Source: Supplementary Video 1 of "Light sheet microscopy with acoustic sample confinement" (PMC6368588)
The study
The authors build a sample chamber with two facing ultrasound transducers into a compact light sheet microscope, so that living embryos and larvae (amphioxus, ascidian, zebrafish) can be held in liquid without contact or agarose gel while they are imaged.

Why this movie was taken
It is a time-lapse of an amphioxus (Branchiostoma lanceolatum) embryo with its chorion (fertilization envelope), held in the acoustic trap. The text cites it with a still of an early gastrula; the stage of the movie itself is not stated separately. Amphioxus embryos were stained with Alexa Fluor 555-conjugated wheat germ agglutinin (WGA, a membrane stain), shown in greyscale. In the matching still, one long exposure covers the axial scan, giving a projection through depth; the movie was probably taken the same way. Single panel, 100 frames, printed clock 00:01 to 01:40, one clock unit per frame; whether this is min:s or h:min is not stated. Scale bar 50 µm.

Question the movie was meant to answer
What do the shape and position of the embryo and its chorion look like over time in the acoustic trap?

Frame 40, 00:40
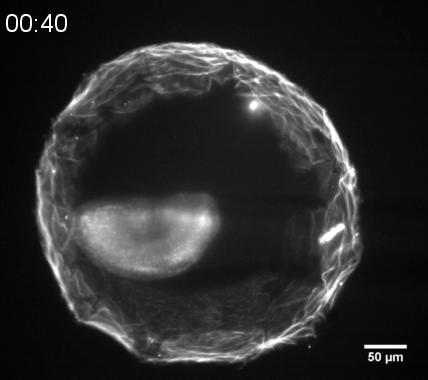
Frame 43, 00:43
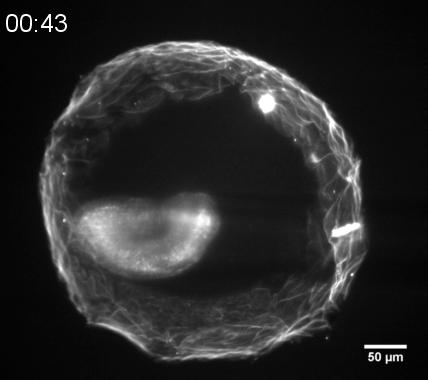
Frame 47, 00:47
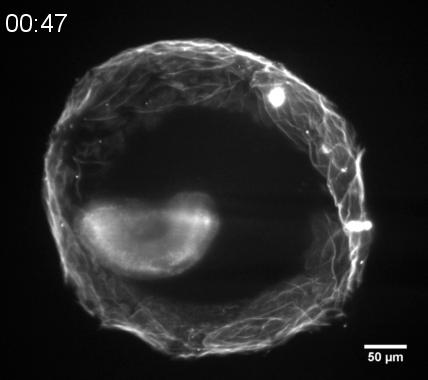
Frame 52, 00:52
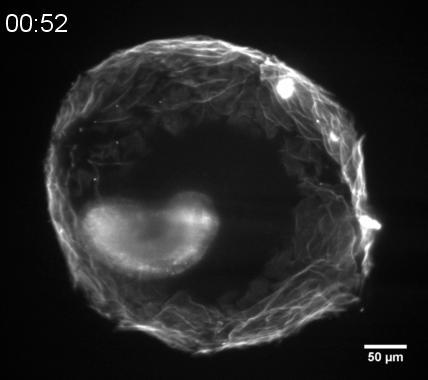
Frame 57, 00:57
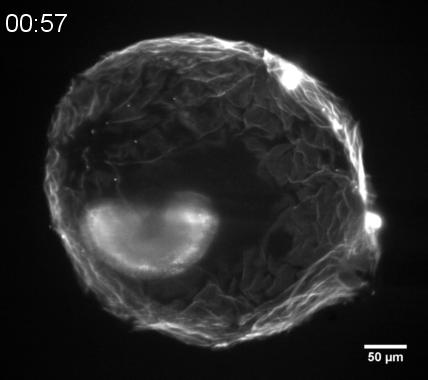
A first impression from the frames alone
The cup does not flatten when the shell rolls back. Seen: the dip grows mostly while the shell jumps and rolls forward (notes: about 4 µm at 00:37, 12 at 00:47, 15 at 00:52). By 01:40 the round body and dark window again look roughly as they did near 00:47-00:51, yet the cup is deeper (about 19 µm) and the embryo stays narrower than at the start. Inference: a tilt that passively tracked the shell should have partly reversed. What remains is a one-way embryo tilt or depth shift triggered at the jump, real vegetal infolding, or both. Amphioxus gastrulation does bend the vegetal plate inward, but the time unit is unknown.

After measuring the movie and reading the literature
Embryo's dent stays when shell turns partly back
In one sound-trapped amphioxus embryo the dent in its flat face deepens while the shell rolls and stays deep when the shell rolls partly back, but this depth-summed view cannot tell a cup turning relative to the camera from a cup folding inward.

Two tests that would settle this cannot be run: depth slices are not available and no frame interval was found. What follows concerns one embryo in one movie.

The embryo is a gastrula, a rounded cap with one flat or dented face where the gut will fold in. The first reader said the dent deepens when the surrounding shell jumps and does not flatten when the shell rolls back. That is there. The dent is 8-9 µm early, 4.5 at frames 31-34, 18-19 at frame 54 and about 20 at the end, with 0.5 µm noise and agreement across thresholds. The embryo narrows from about 166 to 155 µm. The dark window in the shell returns to its area of frames 49-51.

The argument built on it is only partly supported. The shell did not really return: frame 100 matches its best earlier frame, 49, at r = 0.77, against 0.96-0.98 for early returns. The embryo's own view at frames 94-100 resembles frame 60, not 47-51. The dent also lost about 4 µm at frames 15-33, which one-way infolding cannot explain. Up to frame 57 the rate of dent change follows shell movement (rho 0.85). A rigid toy cup can show this range with 20 degrees of tilt. So I think, at about 60%, that the fast change is mainly a cup turning or shifting in depth with the shell. The turn itself is inferred.

Several results go against a turn as the whole answer. After frame 57 the coupling is gone (rho -0.14), and on the last roll-back the dent did not shrink (19.7 to 21.2 µm). At the best-matched embryo view it is still about 4 µm deeper at the end. I tested whether overlapping shell hid the dent earlier; it did not. Tilting a round cup also does not narrow it. A tilt that never came back, or real infolding, could account for this remainder.

Normal B. lanceolatum gastrulae go from flat to capped in about two hours at 19 C, so infolding is possible if the clock is hours and minutes, and not if it is seconds. None of 3 other movies opened shows one-way deepening; Video 2 is the only usable measurement.

The source paper does not mention the change. Its text says the trap fixes embryo orientation, and Figs 1 and 2a show the set-up and one still. Both likely ingredients, gastrula cupping and reorientation of trapped samples, are already in print. Interest is low.

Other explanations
1. Turn plus substantial real infolding (0.3, raised after). For: late dip growth not tied to the shell, residual of about 4 µm, narrowing, final shape like a normal gastrula; published G1-G3 steps are about 1 h apart at 19 C, enough if the clock is h:min. Against: clock unit unknown; no deepening in Video 2 (1 of 1 comparable gastrula measured); a lasting tilt that did not return would also leave a residual.
2. Infolding as the main cause (0.06). Against: early shallowing, drop at f54-58, timing tied to the shell; impossible if the clock is seconds.
3. Threshold or shell-overlap artefact alone (0.02). Against: four fixed and four relative thresholds agree; overlay test negative. It does explain f74-77.
4. Deformation by trap or shell contact (0.02): not tested.

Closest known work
PMC8174843 (opened), nearest: Branchiostoma lanceolatum staging; vegetal side flattens (G0), bends inward (G1), invaginates (G2), cap-shaped (G3), at 5, 6, 7, 8 h at 19 C. Same: flat face becoming a cup. Differs: staged images, no trap, no turning shell. 
PMC10944478 (opened by search terms): ultrasound reorients zebrafish larvae and spheroids on purpose. Same: a trapped sample can take new orientations. Differs: intended; not amphioxus.
PMC6368588 (source, opened): claims fixed embryo orientation. Differs: this one movie suggests orientation or depth may shift.
PMC4657371 (abstract opening only): amphioxus gastrulates by simple invagination.
Left as new: only an unexplained change of view of one embryo in the trap; nothing new about gastrulation is shown.

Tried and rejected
My own idea that shell overlap made the dip look shallow at f58-64, so that nothing was left to explain at matched views: rejected by the overlay test. First edge tracer leaked into the embryo's dark centre and was replaced. Optical flow gave incoherent motion across the jump. Low embryo match at f70-77 is not evidence: overlaid shell texture alone lowers r by 0.06-0.1. Dip in Videos 3 and 4 unreliable. A bead in Video 4 does not settle the clock unit. Toy cup is illustrative, not fitted.

